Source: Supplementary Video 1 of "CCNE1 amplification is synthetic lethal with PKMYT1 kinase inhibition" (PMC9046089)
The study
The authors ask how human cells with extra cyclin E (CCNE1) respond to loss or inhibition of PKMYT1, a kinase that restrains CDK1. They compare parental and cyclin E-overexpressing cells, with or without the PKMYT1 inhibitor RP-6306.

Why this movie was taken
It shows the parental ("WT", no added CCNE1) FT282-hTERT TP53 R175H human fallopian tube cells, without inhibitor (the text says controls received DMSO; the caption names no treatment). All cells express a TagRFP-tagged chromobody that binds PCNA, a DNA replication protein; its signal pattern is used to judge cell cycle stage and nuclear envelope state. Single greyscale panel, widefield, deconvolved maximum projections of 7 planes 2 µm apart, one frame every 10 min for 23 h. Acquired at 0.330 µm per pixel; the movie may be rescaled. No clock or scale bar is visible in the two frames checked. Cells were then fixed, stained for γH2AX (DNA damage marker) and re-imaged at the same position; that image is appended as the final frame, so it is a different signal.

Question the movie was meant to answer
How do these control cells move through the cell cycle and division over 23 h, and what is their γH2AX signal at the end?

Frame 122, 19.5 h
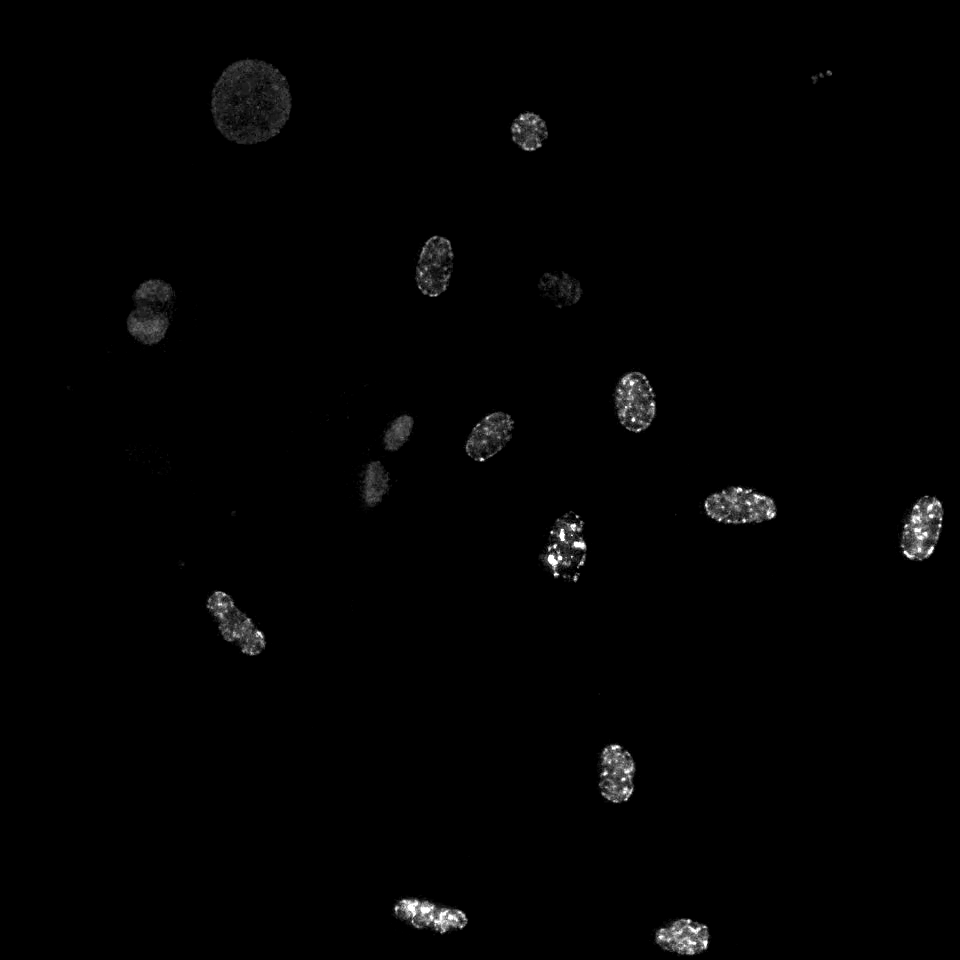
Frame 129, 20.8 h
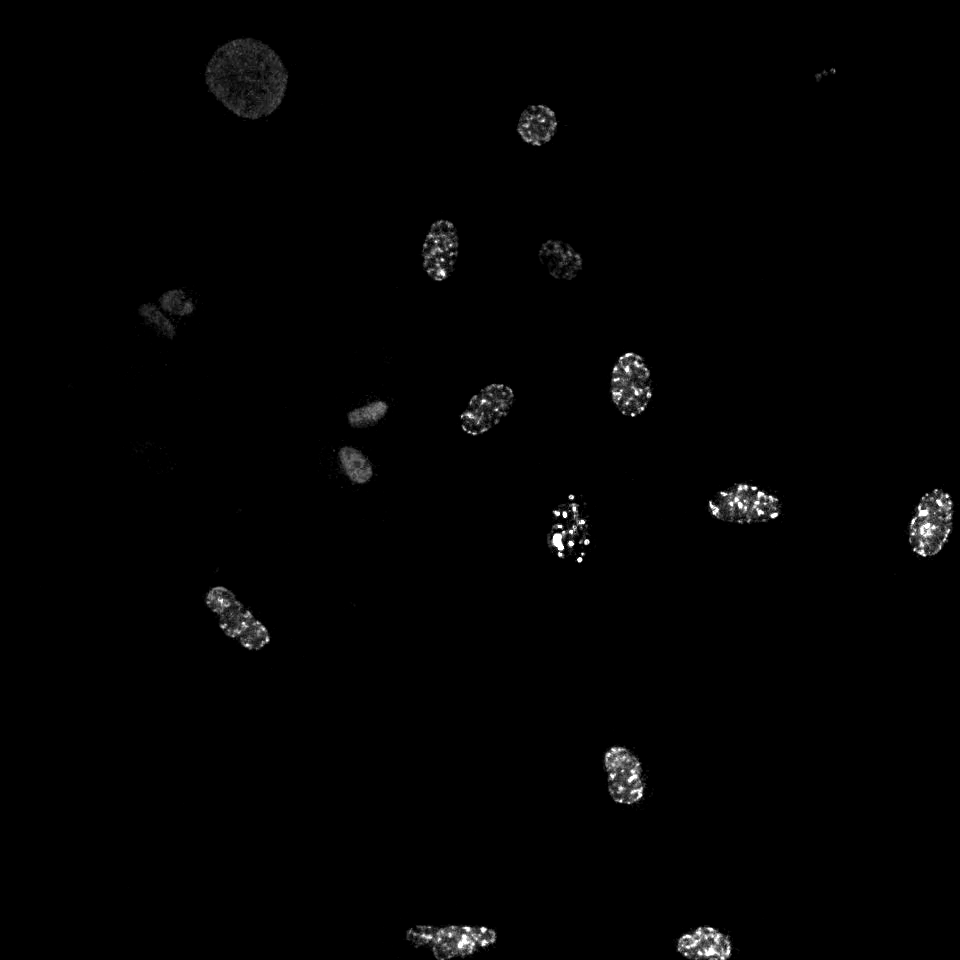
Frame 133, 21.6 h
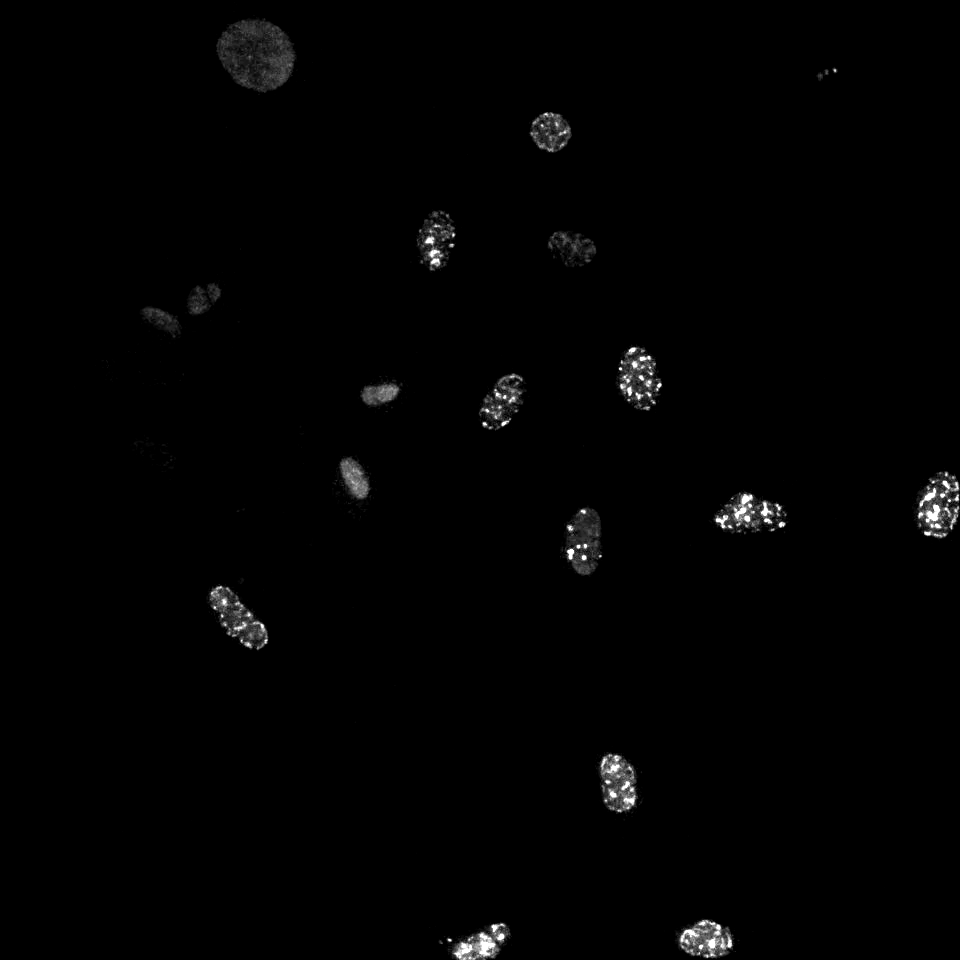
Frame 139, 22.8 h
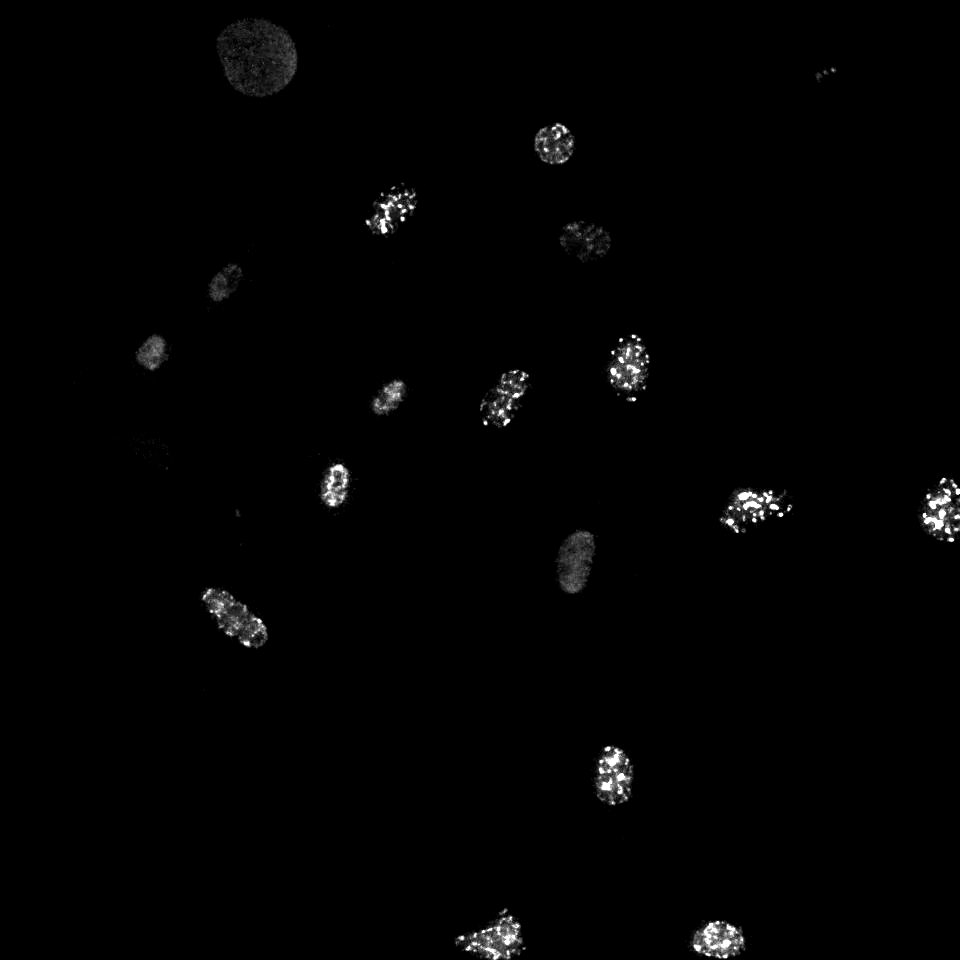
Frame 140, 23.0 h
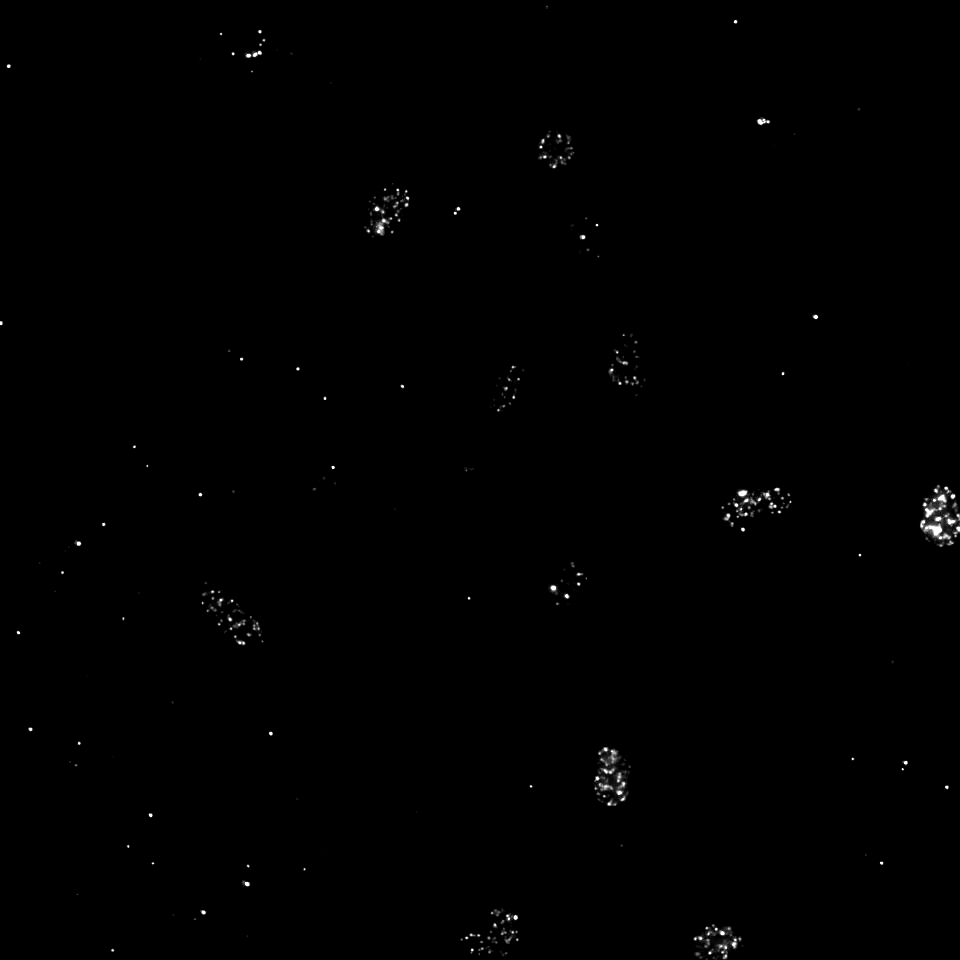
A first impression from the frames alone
ΓH2AX load looks more alike within sister pairs than among cells at the same S-phase stage. Seen: the right-hand elongated nucleus and its sister both carry many bright foci, the two daughters of the 5.3 h mitosis both carry few or weak foci, the two lower lobed sisters are both strongly positive, and the string and chain from the blebbed cell are both moderate. The late-S nucleus above the central one is weak, as is its presumed sister, now in G2. Known: mother-cell replication stress can be passed to daughters, and γH2AX can rise at S-phase forks. Inference: inherited damage or an inherited replication-stress state could set the load, since stage and hours in S do not. Confounds: sisters also share S timing and chromobody level. Bright-chromobody lineages tend to be γH2AX-rich, so bleed-through or interference of the probe with PCNA must be excluded.

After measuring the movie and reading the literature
In one movie, sister cells share damage signal
In one film of untreated human fallopian tube cells, all six pairs of sister cells ended with more similar amounts of a DNA-damage mark than typical unrelated cells, but two other films repeat this only weakly and the cause is untested.

What cannot be tested here comes first. No damage marker was recorded in mother cells, there are no probe-free cells, and there is no second untreated parental movie. The cause of any sister resemblance is therefore open.

What is seen is a resemblance in one movie. When a cell divides, its daughters inherit the same cytoplasm and much the same timetable. All six sister pairs that reached S or G2 before fixation differ less in γH2AX than the median unrelated pair (6 of 6). Sisters differ about 1.4-fold on average, re-paired cells about 2.75-fold (exact p = 0.001). No single pair carries this, and it holds in four lineages that began S phase at about the same time, whose pair means span 4 to 31. Limits are clear: foci counts show nothing, the three pairs free of the image edge give p = 0.067, and the sister is the closest cell for only 6 of 12 cells.

The other movies repeat it weakly. Only 7 of 12 pairs are closer than the median unrelated pair, and sisters are nearest neighbours no more often than chance. Three inhibitor-treated parental pairs are clearly discordant. The pooled re-pairing test still leans the same way (p = 0.028). The fourth movie cannot be tested.

Does shared replication activity explain it? Two tests disagree. γH2AX follows PCNA signal in this movie (Spearman 0.80), and regression on PCNA removes the resemblance (p = 0.58). Matching cells by PCNA keeps it: 11 of 12 cells are closer to their sister than to the median matched stranger (p = 0.0007), though matching is loose. In the other movies regression leaves some concordance (p = 0.03), and in cyclin E cells γH2AX does not follow PCNA at all. Twelve cells cannot settle this.

Probe leakage is unlikely, since nuclei with similar areas of bright PCNA carry γH2AX of 1.8, 7.8 or 24.5. Probe burden is weak: two equally bright mothers gave pairs of 7.9 and 30.8. γH2AX overlies replication sites in 4 of 7 nuclei, and not clearly in the other three.

The source passages and figures I looked at make no sister comparison. The general idea is in print: sister nuclei of binucleated cells share γH2AX counts, and untreated sisters usually share 53BP1 status. Lineage tracking with end-point γH2AX also exists. What is left is a small new case. I favour shared replication state over an inherited stress state, at about 50 to 35; both are inference.

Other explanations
Inherited damage or replication-stress state set in the mother: about 35%. For: PCNA-matched comparison (11 of 12 cells); about 7-fold spread among four lineages with similar S start (pair means 4.2-30.8); published inheritance of 53BP1 lesions and p21. Against: regression on PCNA removes it in this movie (p = 0.58); no damage measured in mothers; discordant sisters in WT + RP-6306 (M6 10.1 v 47.3, M1 14.1 v 1.9).
Chromobody burden causing stress: about 7%. For: the dimmest lineage (D) has least γH2AX. Against: mother's G2 chromobody predicts pair γH2AX poorly (Spearman 0.49, p = 0.33, n = 6); mothers of B and F are equally bright (49.8, 50.7) but pairs are 7.9 and 30.8.
TagRFP bleed-through: about 3%. For: PCNA overlap in 4 of 7 nuclei. Against: similar bright-PCNA area, different γH2AX (B1 234 px, 7.8; C2 197 px, 24.5; G2 191 px, 1.8); CCNE1 nuclei with 445-509 bright pixels have almost none (scaling between movies unknown).
Chance or choice of cells: about 5%, given six pairs, a post hoc claim and weak repetition.

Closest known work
Nearest: PMC13486072 (opened, passages): sister nuclei of binucleated U2OS cells have correlated γH2AX and 53BP1 foci, in controls and after 2 Gy, while randomly paired nuclei do not. Same: sister-versus-random γH2AX test. Differs: shared cytoplasm, radiation study, foci counts.
PMC12176655 (opened, passages): live PCNA/53BP1 lineage tracking, then γH2AX staining; scores γH2AX difference in 27 untreated sister pairs and finds heterogeneity raised by ATR inhibition. Differs: U-2 OS/RPE-1, endogenous tags, emphasis on asymmetry; no sister-versus-unrelated test in the passages read.
PMC5364389 (opened, passages): unperturbed RPE-1 sisters share 53BP1 status in 71% of mitoses and G1 p21 (R = 0.81). Differs: G1, p53-proficient.
Left as new: only that, in one movie, six separated sister pairs of TP53 R175H fallopian tube cells in S/G2 have similar γH2AX intensity.

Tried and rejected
Foci count: no concordance, limited by merged foci in dense nuclei. Division time as predictor of pair γH2AX: none (Spearman -0.14). Mother G2 chromobody level: not significant. Bleed-through: rejected as main cause. CCNE1 pair N0 was mis-segmented in a check and dropped; both sisters are dim with almost no γH2AX. The pooled 18-pair raw p of 0.0005 is led by the movie that suggested the idea, so I do not rest on it. Sister as nearest cell in the other movies: chance level. Tracking was by eye on sampled frames; E and M8 are the least certain pairs.

